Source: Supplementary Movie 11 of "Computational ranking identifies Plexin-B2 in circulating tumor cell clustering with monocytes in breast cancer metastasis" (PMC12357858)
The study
The authors study the transmembrane protein Plexin-B2 (PLXNB2) in breast cancer cells. They remove, reduce or mutate it, then examine the behaviour of tumor cells in culture, in blood and in mice.

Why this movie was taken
It is one condition of a suspension assay comparing control, PLXNB2-knockout and knockout cells carrying full-length or mutant PLXNB2. Here, human MDA-MB-231 (triple-negative breast cancer) cells with PLXNB2 knocked out by CRISPR/Cas9 have full-length PLXNB2 put back by overexpression. Cells were trypsinized, dispersed to single cells and plated (20,000 per well, by the general protocol) in 96-well plates coated with PolyHema, then imaged in an IncuCyte live-cell imager. Green is cell fluorescence, probably the Luc2-eGFP label used in the study (the knockout vector also carried GFP); it marks the cells and is not stated to report PLXNB2. Single panel, one field of 1.70 x 1.27 mm; scale bar 300 µm. No clock is printed and the frame interval is not given; the general protocol monitors cells for 24 h.

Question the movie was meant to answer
How do knockout cells given back full-length PLXNB2 arrange themselves in suspension over time?

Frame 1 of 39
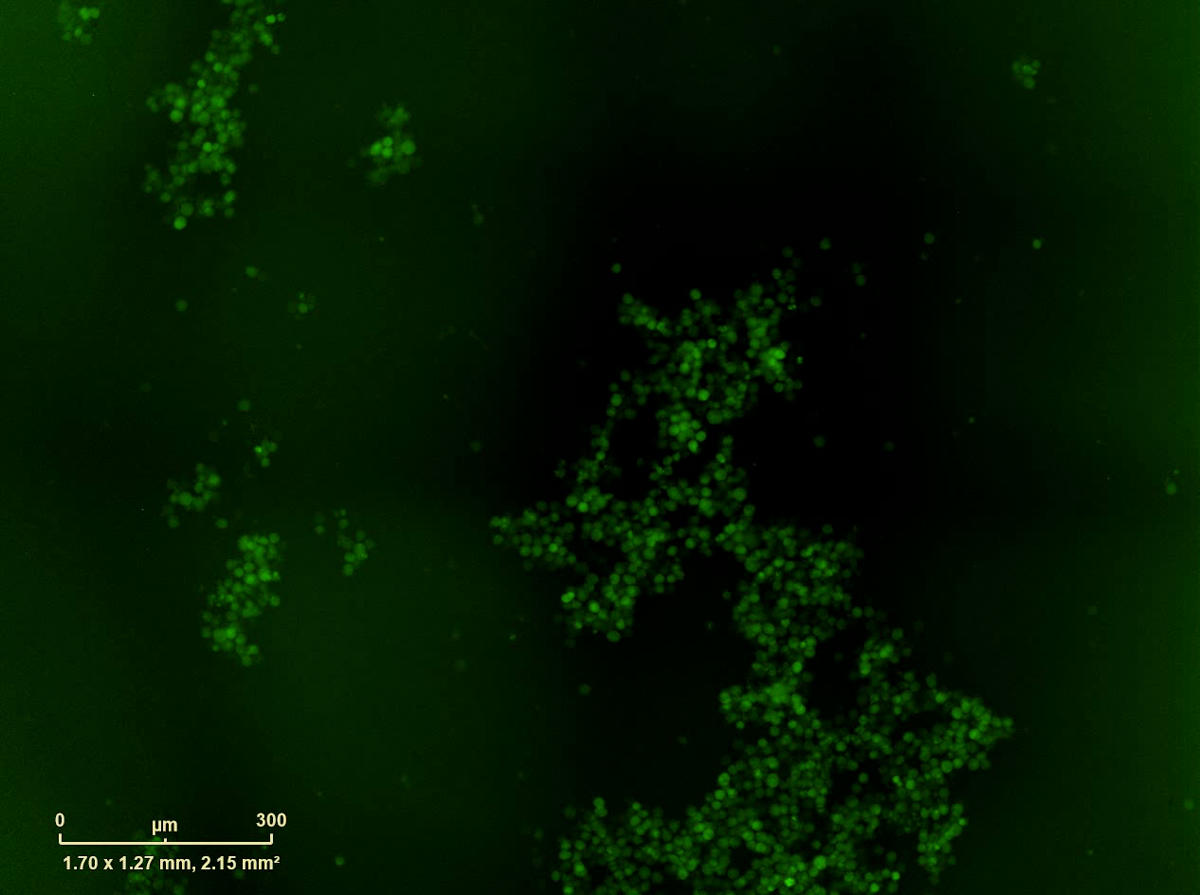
These are MDA-MB-231 breast cancer cells denied a surface to grip. PolyHema blocks integrin attachment to the plastic, so the cells stay round, and the strongest adhesion open to them is to each other. Trypsin has cut many of their surface proteins, which they must replace before they can bind firmly. This mesenchymal line is known to have little E-cadherin, so other surface molecules must do much of the holding. Plexin-B2 is a candidate: in other systems it is a receptor for class 4 semaphorins, and in human stem cells it works through RAP1/2 to tune actomyosin tension and cell-cell adhesion (PMC8517024). Here the knockout cells carry full-length PLXNB2 again, so the test is whether they gather and tighten into clusters.

At the start of the clip the cells are already grouped but not compacted. Most lie in one branching raft, roughly a millimetre long and riddled with gaps, with smaller islands and a scattering of single cells around it. Within the islands each cell, about 15 µm across, keeps its round outline, so contacts are small and probably weak. The control, knockout and mutant clips of the same assay open with almost all cells scattered singly, so here assembly has probably been under way for some time before the first frame. Settling and fluid swirl could also have swept cells together, so this grouping alone does not show PLXNB2-dependent adhesion. GFP marks the cells, not the amount of PLXNB2.

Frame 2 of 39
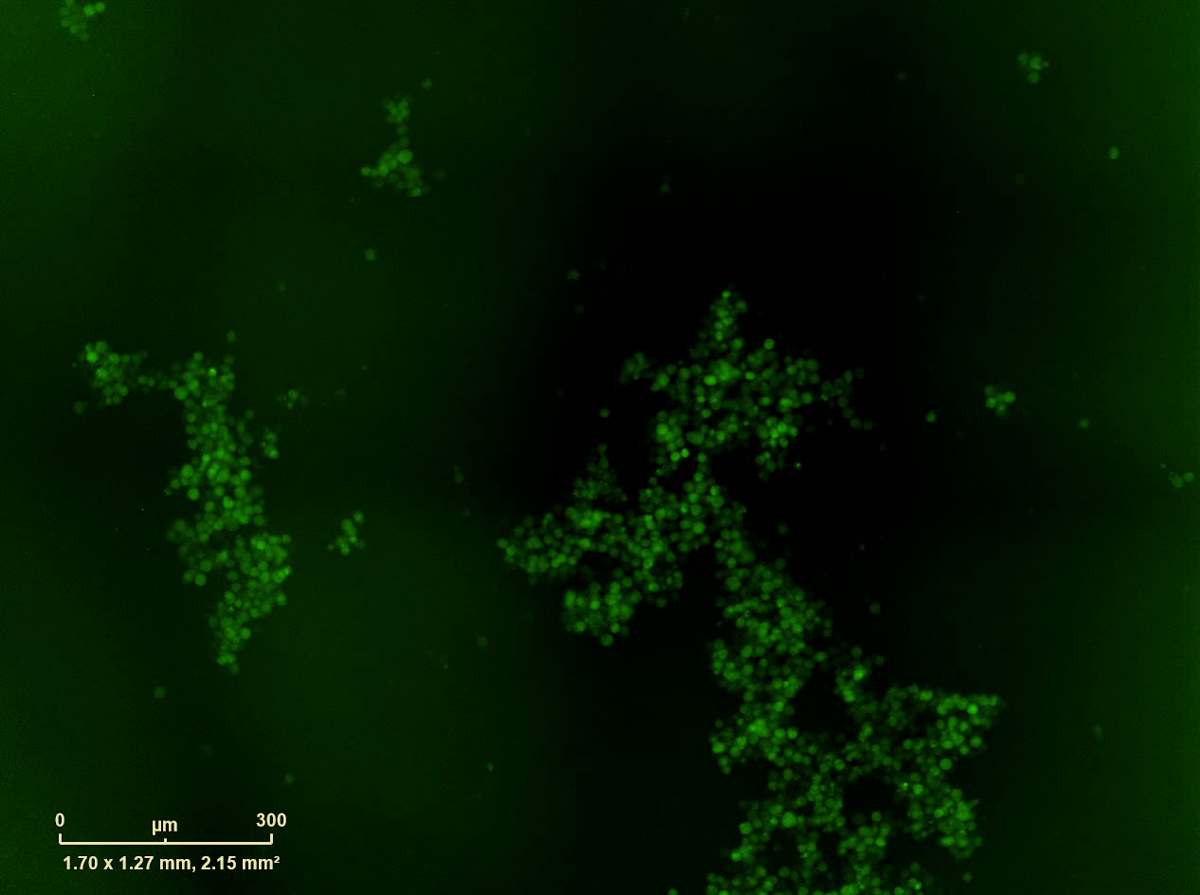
The cells are gathering into larger groups, mostly because whole islands meet and stick. The long island at the upper left is gone from its place, and a larger continuous one now lies where two smaller islands sat below it. Most likely the upper island drifted down some 400 µm and joined them, though one skipped interval cannot prove its identity. Round cells without a foothold on PolyHema could hardly crawl that far together, so fluid movement probably carried them. What the cells supply is adhesion, strong enough for an island to travel largely intact and hold on contact.

The main raft keeps its branching plan but is being remodelled. Its upper part is packed more closely, while a thin cell bridge along one side has parted, leaving a stub. Early cortical tension pulling on weak contacts could do this, as could flow. Individual cells are still round, so firm compaction has not begun, and PLXNB2's contribution cannot be judged from this condition alone.

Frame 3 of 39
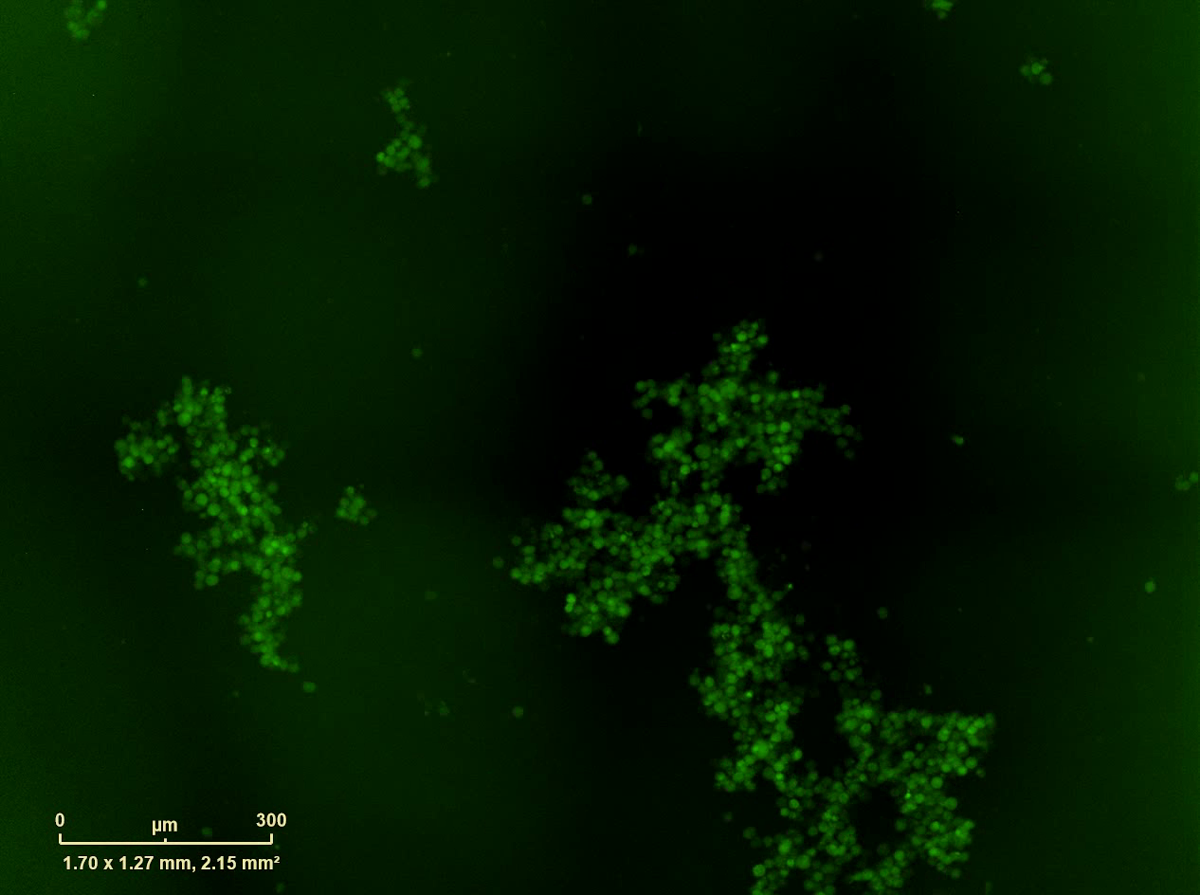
The islands are drawing in their loose arms, as expected if contacts now hold well enough to transmit pull between cells. The left island keeps its identity but is shorter: the side group that hung from a thin bridge has swung against the main body, and a small straggling clump nearby, probably the same one, has become rounder. Actomyosin tension and widening contacts could do this, though flow could also fold a floating arm.

The main raft is tightening locally rather than shrinking evenly. Its top has moved inward, while the neck joining upper and lower halves has thinned and the gaps in the lower half have widened. Cells probably slide into thicker strands and leave the weakest links stretched. That the neck still holds shows these links bear some load. Most cells remain distinctly round, so this is rearrangement of loosely joined cells, not yet firm compaction.

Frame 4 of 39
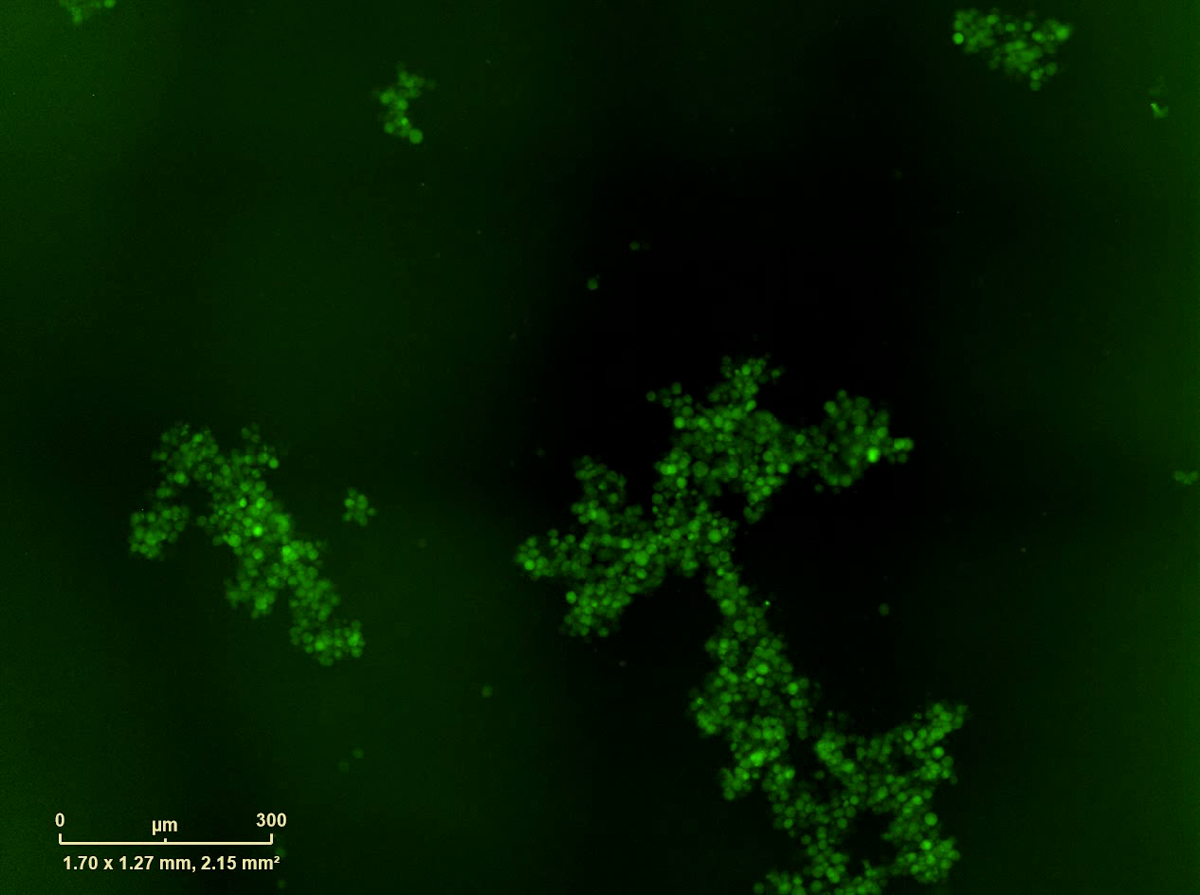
The raft appears to be growing by capturing another cluster while its lower branches fold inward. A rounded group about 130 µm across now hangs from the upper right arm by a narrow bridge of cells. It most likely drifted in from outside the field, since no free island of that size was visible before, though some of its cells may come from the old arm. Capture would need only surface adhesion at a few contacts, with the wider interface built later.

Lower down, the protruding stub has folded away, the neighbouring gap has narrowed and the right lobe has moved inward. The thin neck still holds the two halves together.

The left island's side group has swung away from the body on a hinge near its top, and the tail has swung the other way. This weakens my earlier reading of active drawing-in: flow turning loosely linked arms explains it at least as well. Cells remain round, so contacts have not broadened enough for firm compaction.

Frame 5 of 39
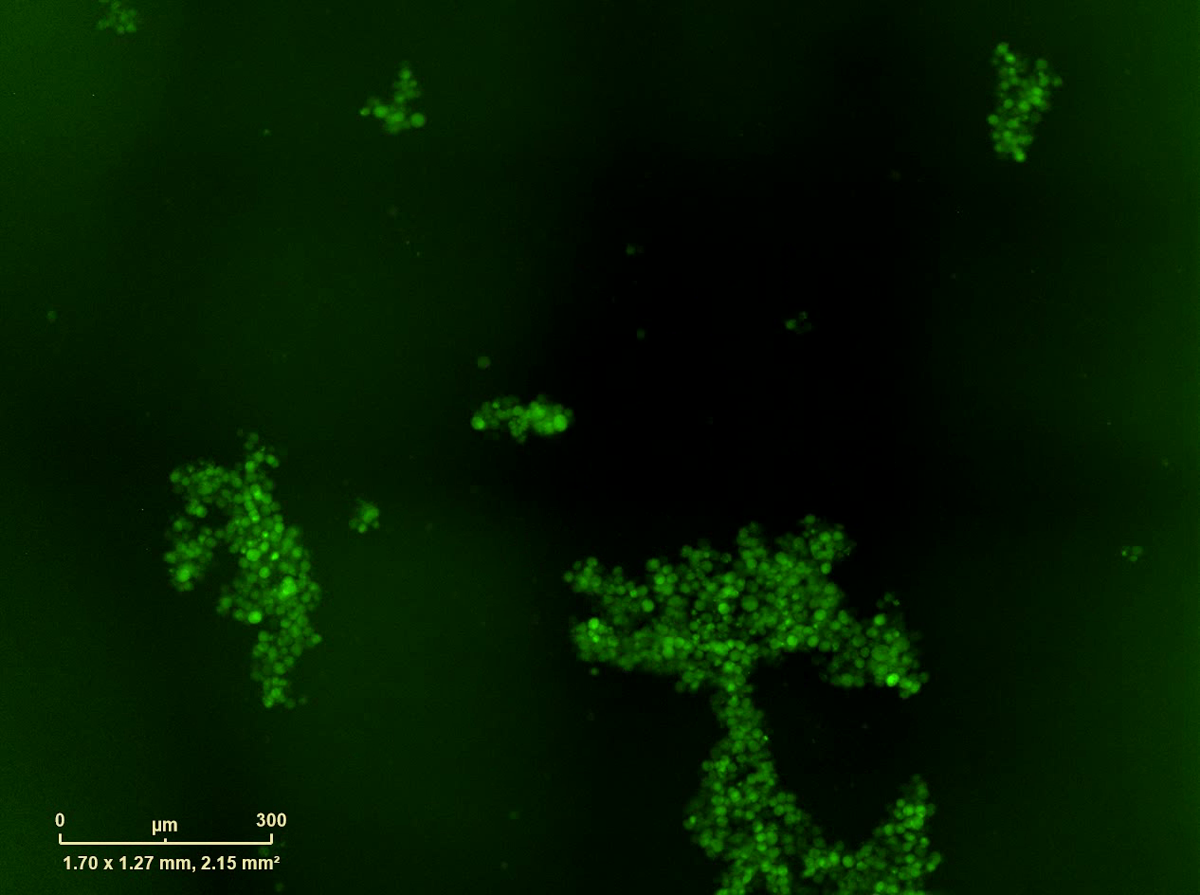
The raft's upper half is closing in on itself, turning separate branches into one broad, nearly continuous sheet. The top lobe has come down against the left arms, filling the clefts between them, so cells that faced open medium now have neighbours to bind. The group that appeared on the right arm last time has swung downward but stayed attached, now through a wider join, as expected if new contacts are recruited after first capture.

The raft has also moved about 190 µm at the neck, with its top moving farther than its lower right arm, so it is folding and shortening as well as drifting. Nearby small clumps barely moved, which argues against uniform flow, but local currents or pull from cells beyond the field remain possible. The neck held throughout.

The upper right island turned as a fairly intact unit, while the left island's side group swung back inward, again behaving like a loose hinge. A new elongated cluster beside the raft either drifted in or broke off. Cells remain round: contacts are multiplying without firm compaction.

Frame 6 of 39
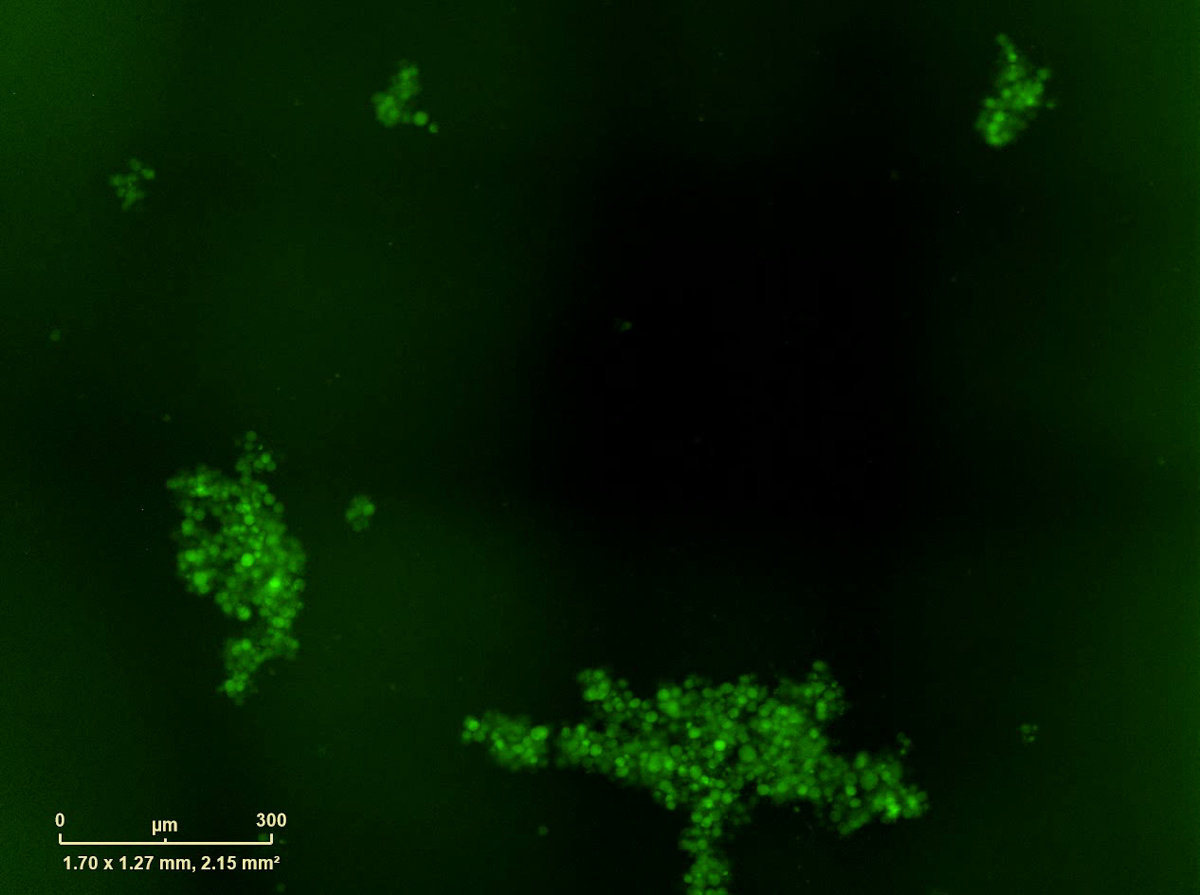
The smaller aggregates show the first hints of compaction, while drift brings larger groups together. The small clump beside the left island has become rounder, with less distinct cell outlines, and the upper left and upper right islands have drawn in. Wider contacts and cortical tension would do this, and small groups have the least to rearrange; tilting or a slight focus change could mimic part of it.

The left island's side group has closed against the body, leaving only small gaps where there was an open cleft. Flow may have swung it there, but new contacts could now make the closure last.

The elongated cluster has moved about 460 µm and lies end to end with the raft's left arm, about one cell width away, so it is close but not clearly captured. The raft's sheet moved about 200 µm the same way, carrying the lower lobes out of view. Several small clumps shifted similarly while the left island stayed put, favouring local currents over crawling.

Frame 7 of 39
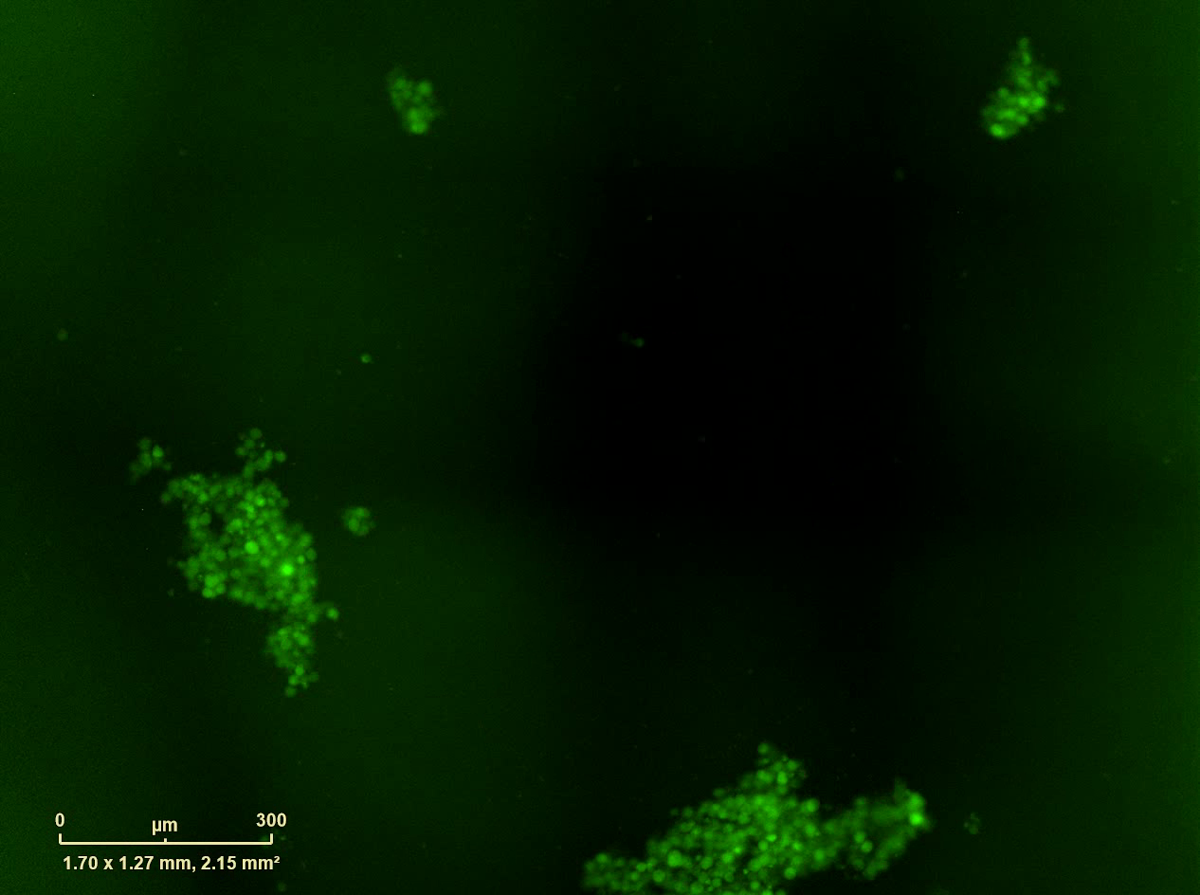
The left island is consolidating its body while its tail still moves freely. The side group that closed against it last time has stayed closed, and the remaining gaps between cells have narrowed. This supports lasting contacts there, whereas the tail has swung across on its thin join, as a loosely linked arm would. A loose clump now sits beside the island's top, probably the one that was about 400 µm above it; they are nearly touching, not clearly joined.

The raft has turned as it drifted farther out of view. Its top lobe moved about 145 µm, almost matching a nearby free clump, while its right arm's tip stayed put. Flow explains this well, and the cells supply enough adhesion to hold together. The end-to-end cluster is no longer visible, so its capture remains unproven.

The upper left island is more compact and its trailing cells are no longer separate, either absorbed or lost. Most cells elsewhere remain round and distinct.

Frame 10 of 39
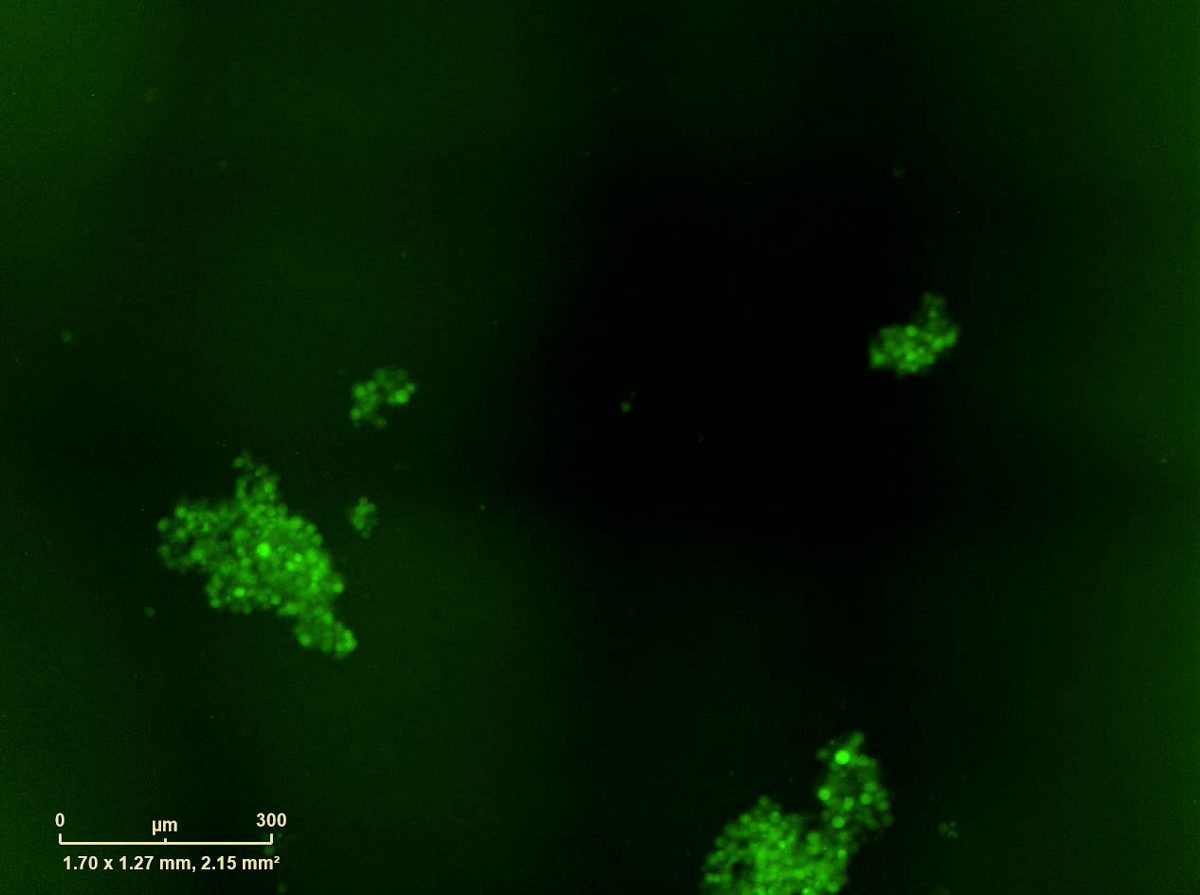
The left island is turning loose attachments into a thicker aggregate. Its internal gaps have largely closed, the clump near its top left is no longer separate and has probably joined that shoulder, and the group on top has a broader base. The tail has drawn up into a short, thick lobe. Because these changes persisted while the tail swung, they favour new contacts and probably cortical tension over flow alone, though overlapping layers could also hide gaps.

Small groups remain easily deformed. The upper left island travelled about 410 µm, then stalled just short of the left island and opened into a curved cluster; the neighbouring clump also lost its round outline. The early compaction I inferred in these two was therefore reversible, or only a change of orientation.

The upper right island stayed put, then shifted about 370 µm in one interval, pointing to local, intermittent currents. The raft's right arm pivoted upright on a narrow join that held, so adhesion there resists separation but not bending.

